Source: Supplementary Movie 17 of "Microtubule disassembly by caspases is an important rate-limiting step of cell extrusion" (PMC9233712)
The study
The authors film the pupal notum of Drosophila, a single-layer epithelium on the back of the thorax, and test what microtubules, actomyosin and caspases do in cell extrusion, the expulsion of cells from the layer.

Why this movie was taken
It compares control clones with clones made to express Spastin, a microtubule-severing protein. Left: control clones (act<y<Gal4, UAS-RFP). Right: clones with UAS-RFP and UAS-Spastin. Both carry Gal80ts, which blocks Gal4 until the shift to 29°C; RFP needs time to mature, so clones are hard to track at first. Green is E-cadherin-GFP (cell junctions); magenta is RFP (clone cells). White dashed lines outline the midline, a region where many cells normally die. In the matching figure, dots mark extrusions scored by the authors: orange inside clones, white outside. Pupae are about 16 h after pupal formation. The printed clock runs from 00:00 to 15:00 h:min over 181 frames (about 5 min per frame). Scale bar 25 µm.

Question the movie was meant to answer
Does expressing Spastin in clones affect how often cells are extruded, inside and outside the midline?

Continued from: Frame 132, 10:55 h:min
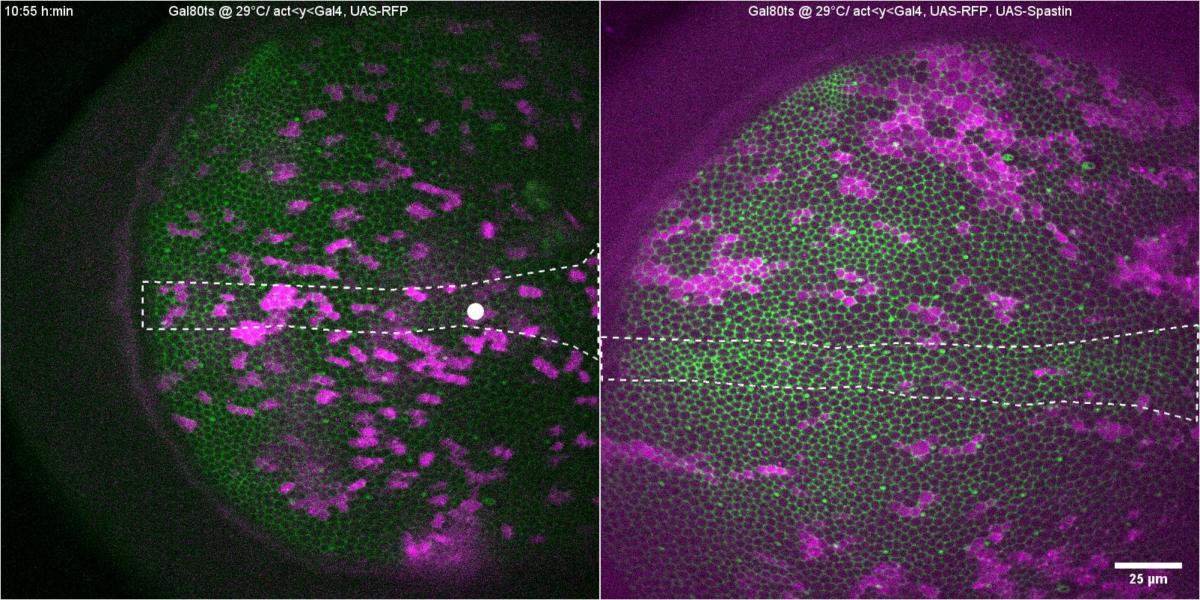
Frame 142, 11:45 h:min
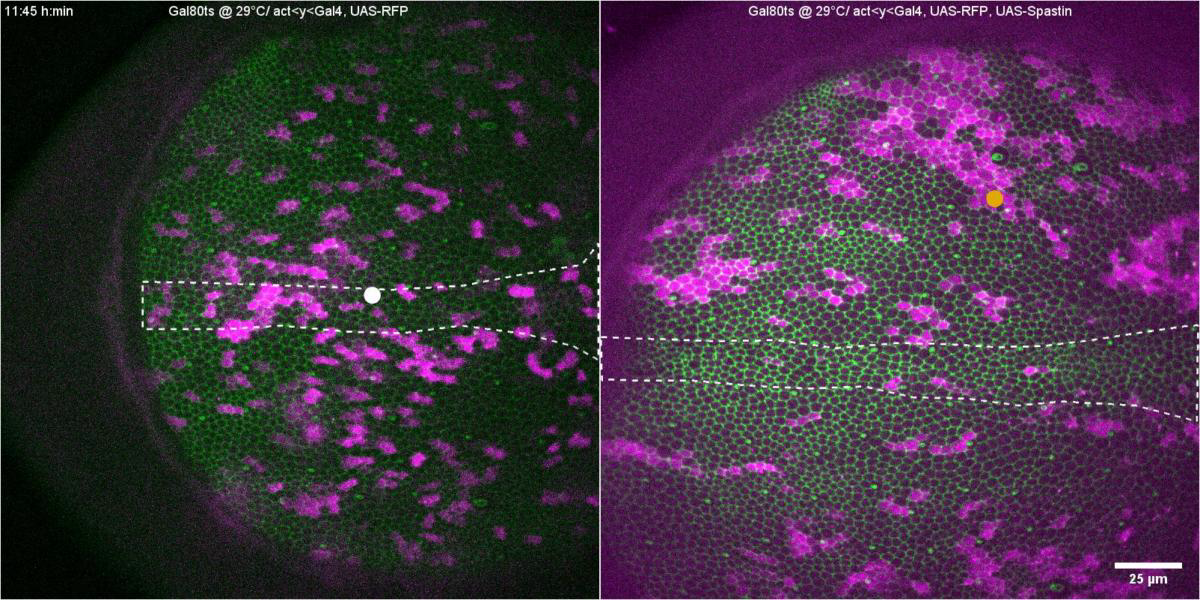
Spastin cells keep leaving mostly outside the midline: of thirteen clone cells scored after 10:55, ten are lateral, one is at the posterior midline border and two are within the midline (11:10 in its anterior part, 11:40 posteriorly). The control loses one lateral clone cell (11:30), one midline clone cell (11:40) and three non-clone cells.

A thin lateral Spastin clone loses three cells at 11:30–11:35, two of them about 8 µm apart. The border of the large broad-celled patch loses cells at 11:20 and 11:45, about 10 µm apart, while its interior persists; another exit at 11:25 falls among the dense clone cells of the posterior lateral patch. Exits at an edge may reflect compression or tension from unlabelled neighbours, though mechanics are not measured here.

Four unlabelled cells leave the posterior midline of the Spastin tissue, three of them within 15 minutes and about 7 µm. Close exits are therefore not peculiar to labelled Spastin cells and may belong to the hotspot, unless these marks include repeat scores or undetected Spastin cells. E-cadherin junctions remain continuous.

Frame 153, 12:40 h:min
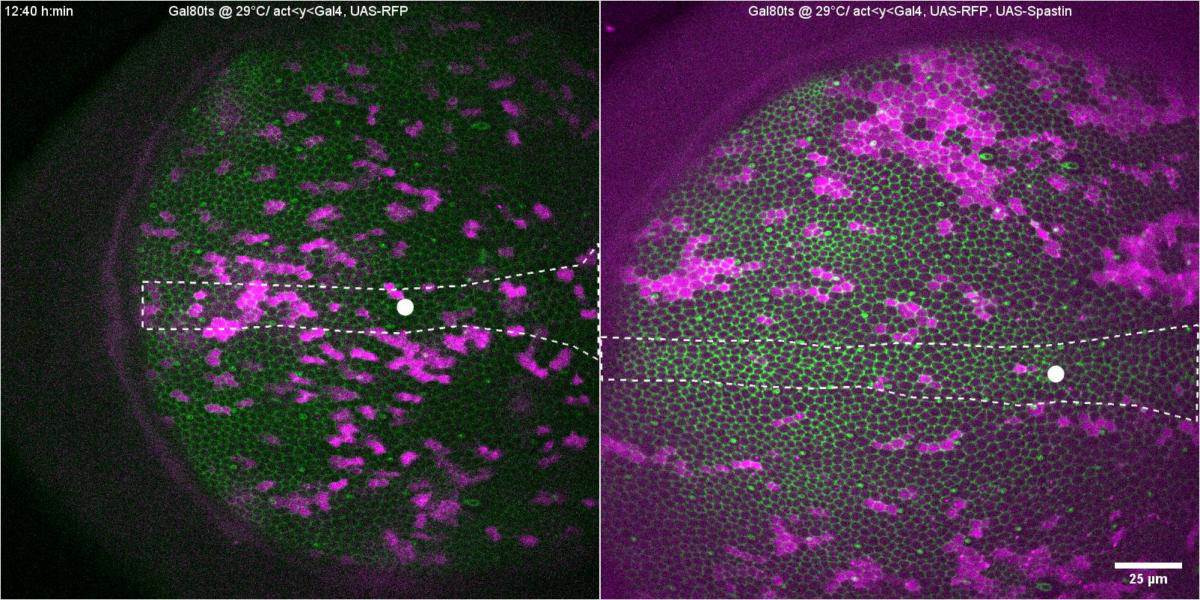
Spastin cells leave in bursts at about the earlier pace: seventeen are scored after 11:45, three at 11:50, seven at 12:05–12:10, two at 12:15–12:20, three at 12:25, two at 12:30 and none in the last ten minutes. Ten lie outside the midline and seven in it. Several midline marks fall where I see little RFP, so their clone identity rests on the authors' scoring. Few labelled Spastin cells are left in the midline, so these exits draw on a small remaining group.

The control loses no clone cell but six non-clone cells, three in the midline and three outside it. Background extrusion therefore continues, while control clone cells stay put even though many are present. Three unlabelled cells leave the Spastin midline, two at 12:35 and one now.

Exits fall at the narrow end of the large broad-celled patch (11:50 and 12:25) and near the anterior and posterior patches, mostly sparing interiors and fitting a role for boundary mechanics. Two lateral marks at 12:30 nearly overlap, probably adjacent sisters leaving together, and one midline site is marked at both 12:05 and 12:25, so duplicate marks are possible. E-cadherin junctions show no lasting gaps.

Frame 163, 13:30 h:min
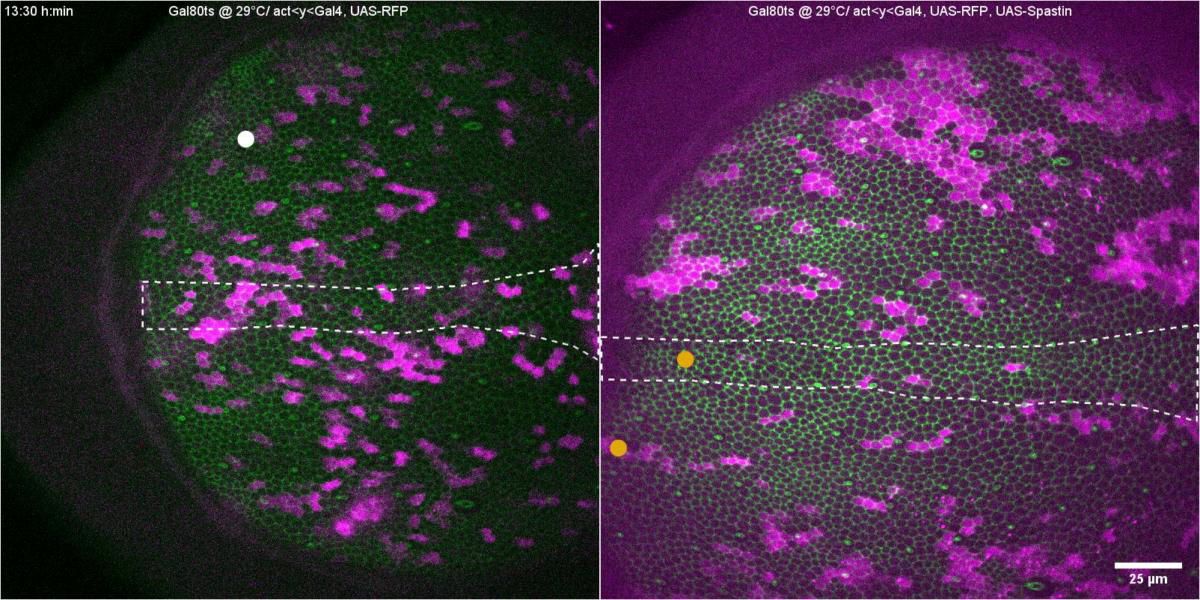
Spastin cells keep leaving one by one, but more slowly: nine clone cells are scored after 12:40, against seventeen in the previous interval of similar length. Seven are outside the midline (12:45, 12:55, two at 13:00, two at 13:20, one now) and two are in its anterior part. The control loses two midline clone cells (13:10 and 13:25) and seven non-clone cells, five of them lateral, so background extrusion is not confined to the hotspot. The slowing may mean the most susceptible Spastin cells have already gone, though it is within the variation seen before.

One 13:00 exit lies inside the large broad-celled patch, where clone cells converge on a shrinking apex in a rosette just beforehand. Clone edges may favour extrusion but are not required for it. Other exits still fall near clone margins. The two midline exits lie about 12 µm and 25 minutes apart, in a place where little RFP is visible.

The blurred RFP brightening under the lateral control epithelium is probably subepithelial cells, as before. E-cadherin junctions stay continuous in both tissues.

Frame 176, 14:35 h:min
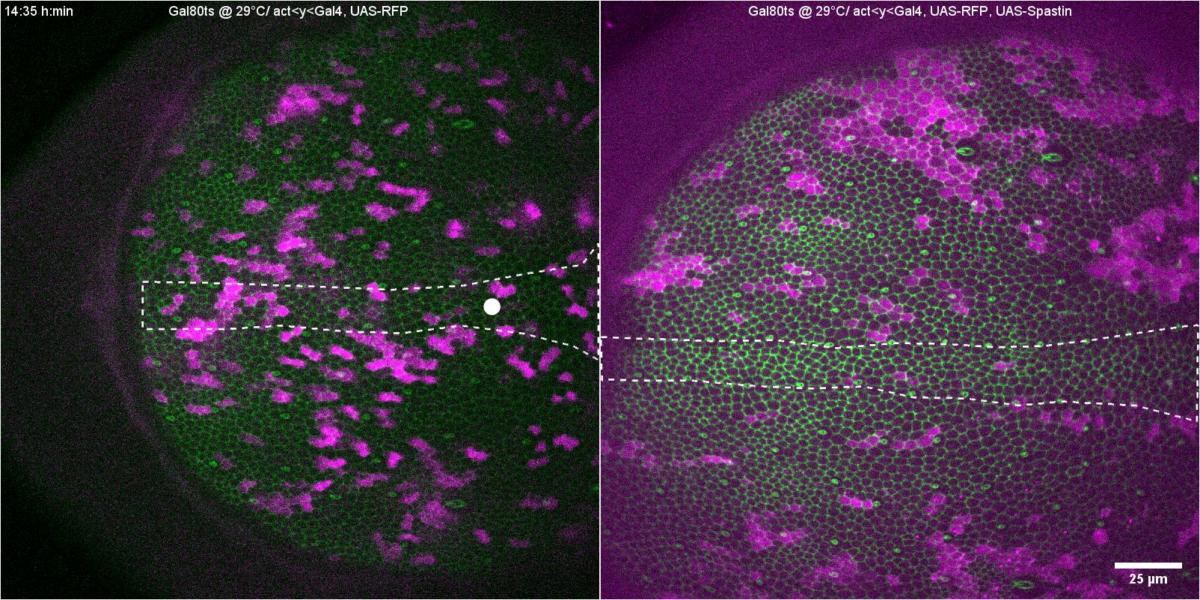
Spastin extrusion now comes more from the midline than from outside it. After 13:30, fourteen clone cells are scored: eight in the midline and six lateral, at a pace close to the previous interval. Three posterior midline cells leave together at 13:35, two of them about 6 µm apart, and others follow there and more anteriorly; two marks at 13:55 and 14:05 share one site and may be the same cell. Labelled Spastin cells have become scarce in the midline, covering about 4% of its area against about 12% at 07:25, while control clones still cover about 30%. So microtubule loss appears to strip clone cells from the hotspot as well as to add lateral exits.

The control loses four clone cells, two in the midline and two lateral, and eight non-clone cells in, beside or lateral to the midline, while most of its lateral clones persist. Two of the non-clone cells leave the midline together at 14:25, about 5 µm apart, so close exits occur without Spastin.

One 14:00 exit lies well inside the large broad-celled patch, as at 13:00. No unlabelled loss is scored in the Spastin tissue, and most broad cells remain within continuous E-cadherin junctions. Microtubule loss probably raises each cell's chance of extrusion without making it inevitable.

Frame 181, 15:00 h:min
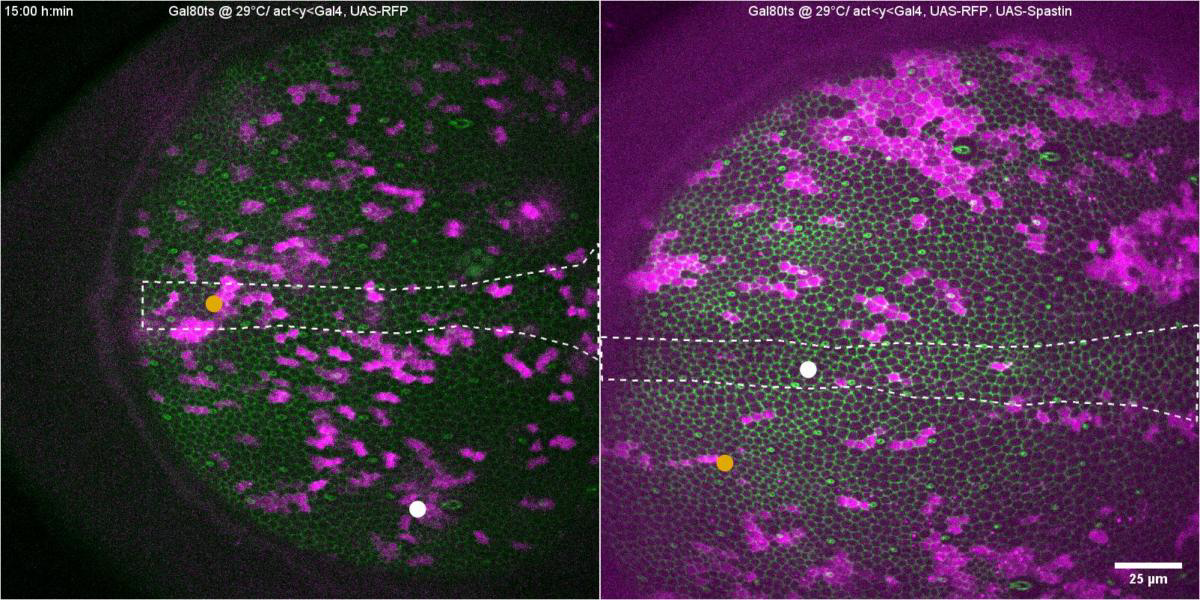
Extrusion in the Spastin clones nearly stops over these last 25 minutes: one clone cell is scored, now, at the end of a thin lateral row, plus one unlabelled midline cell. The control loses three clone cells, one lateral (14:45) and two in the midline (14:50 and now), and three non-clone cells. This reversal is brief and rests on few cells.

The two control midline clone cells lie about 6 µm apart. A lateral non-clone cell also leaves now, about 4 µm from the 14:45 clone exit, although blurred RFP beneath makes clone identity there less certain. Close exits are therefore ordinary in tissue with intact microtubules too.

Since 07:25, 121 Spastin clone cells have been scored leaving against 19 control: 81 against 6 outside the midline and 40 against 13 inside. Outside, the two tissues hold similar numbers of RFP cells, very roughly 500 each; inside, the control holds about 100 and the Spastin tissue about 50, falling to about 20. Per clone cell, extrusion is therefore raised in both regions, which supports microtubule loss easing it. Many broad cells remain within continuous E-cadherin junctions, so severing makes extrusion likelier, not obligatory.

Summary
The notum epithelium loses cells one at a time while neighbours reseal E-cadherin junctions. In earlier work, caspase activation usually precedes apical constriction and extrusion. At 00:00 both tissues were intact and RFP was faint. Until about 03:50 a round of division roughly halved the apical area of unlabelled lateral cells in the Spastin tissue, with a smaller fall in the control. Extrusion first took mainly unlabelled midline cells, then many control clone cells too (35 from 02:00 to 03:50), so the normal hotspot was active. From about 04:00 Spastin clone exits pulled ahead, from the lateral epithelium and the midline, and were most frequent from 04:00 to 08:00 (26–31 per hour, against 1–9 in control). They then continued in bursts and slowed after about 12:40. Spastin clones dwindled in the midline from about 09:00, while control clones persisted there. Junctions showed no lasting gaps, and many broad Spastin cells remained at 15:00. Probably, losing microtubules removes support for the apex and makes constriction easier, so extrusion becomes likelier without being inevitable. Neither microtubules nor caspases were visible.

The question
Yes, in both regions. Over the whole movie about 257 Spastin clone cells are scored leaving against 73 in control; from 07:25 to 15:00, 121 against 19. Outside the midline in that period it is 81 against 6, with very roughly 500 RFP cells at risk in each tissue, about a twelvefold difference. Inside it is 40 against 13, although the Spastin tissue holds fewer RFP cells there (about 50 falling to 20, against about 100), so the rate per clone cell is also several times higher. The midline figure is less certain, because a quarter of its late Spastin marks show little RFP. Before 03:50 no clear difference exists. Some marks may be repeats, cell numbers come from rough segmentation, and the comparison covers one animal per condition. The movie cannot say whether caspases are needed.

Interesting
1. From 01:55 to 03:50 many Spastin cells stay broad while unlabelled cells shrink by dividing (median about 10–13 against 8–10 µm²). Later the excess persists mainly in the large lateral patch, where enclosed unlabelled cells are broad too, so region contributes. Spindle loss may block division, leaving large, possibly polyploid cells. Moderate confidence in the early size difference, low in the cause. Test with histone-RFP, phospho-histone H3 and DNA content.

2. Small clones and clone margins lose cells disproportionately: after 07:25, about 12% of lateral Spastin exits come from surroundings mostly made of clone cells, which hold about a third of the lateral clone area. Interior exits do occur (13:00, 14:00). Boundary tension, compression or cell competition could matter. Low to moderate confidence; test with laser ablation of junctions and competition reporters.

3. Unlabelled losses in the Spastin tissue fall from 20–30 per hour between 02:00 and 06:00 to four or fewer after 09:00, while control losses continue at up to eight. Many early ones may be Spastin cells with immature RFP, so early counts would understate the effect; a non-autonomous rise is the alternative. Low to moderate confidence. Test with a clone marker independent of Gal80ts. Close pairs of Spastin exits are no commoner than after shuffling their times, so the movie does not show that Spastin overrides ERK protection.

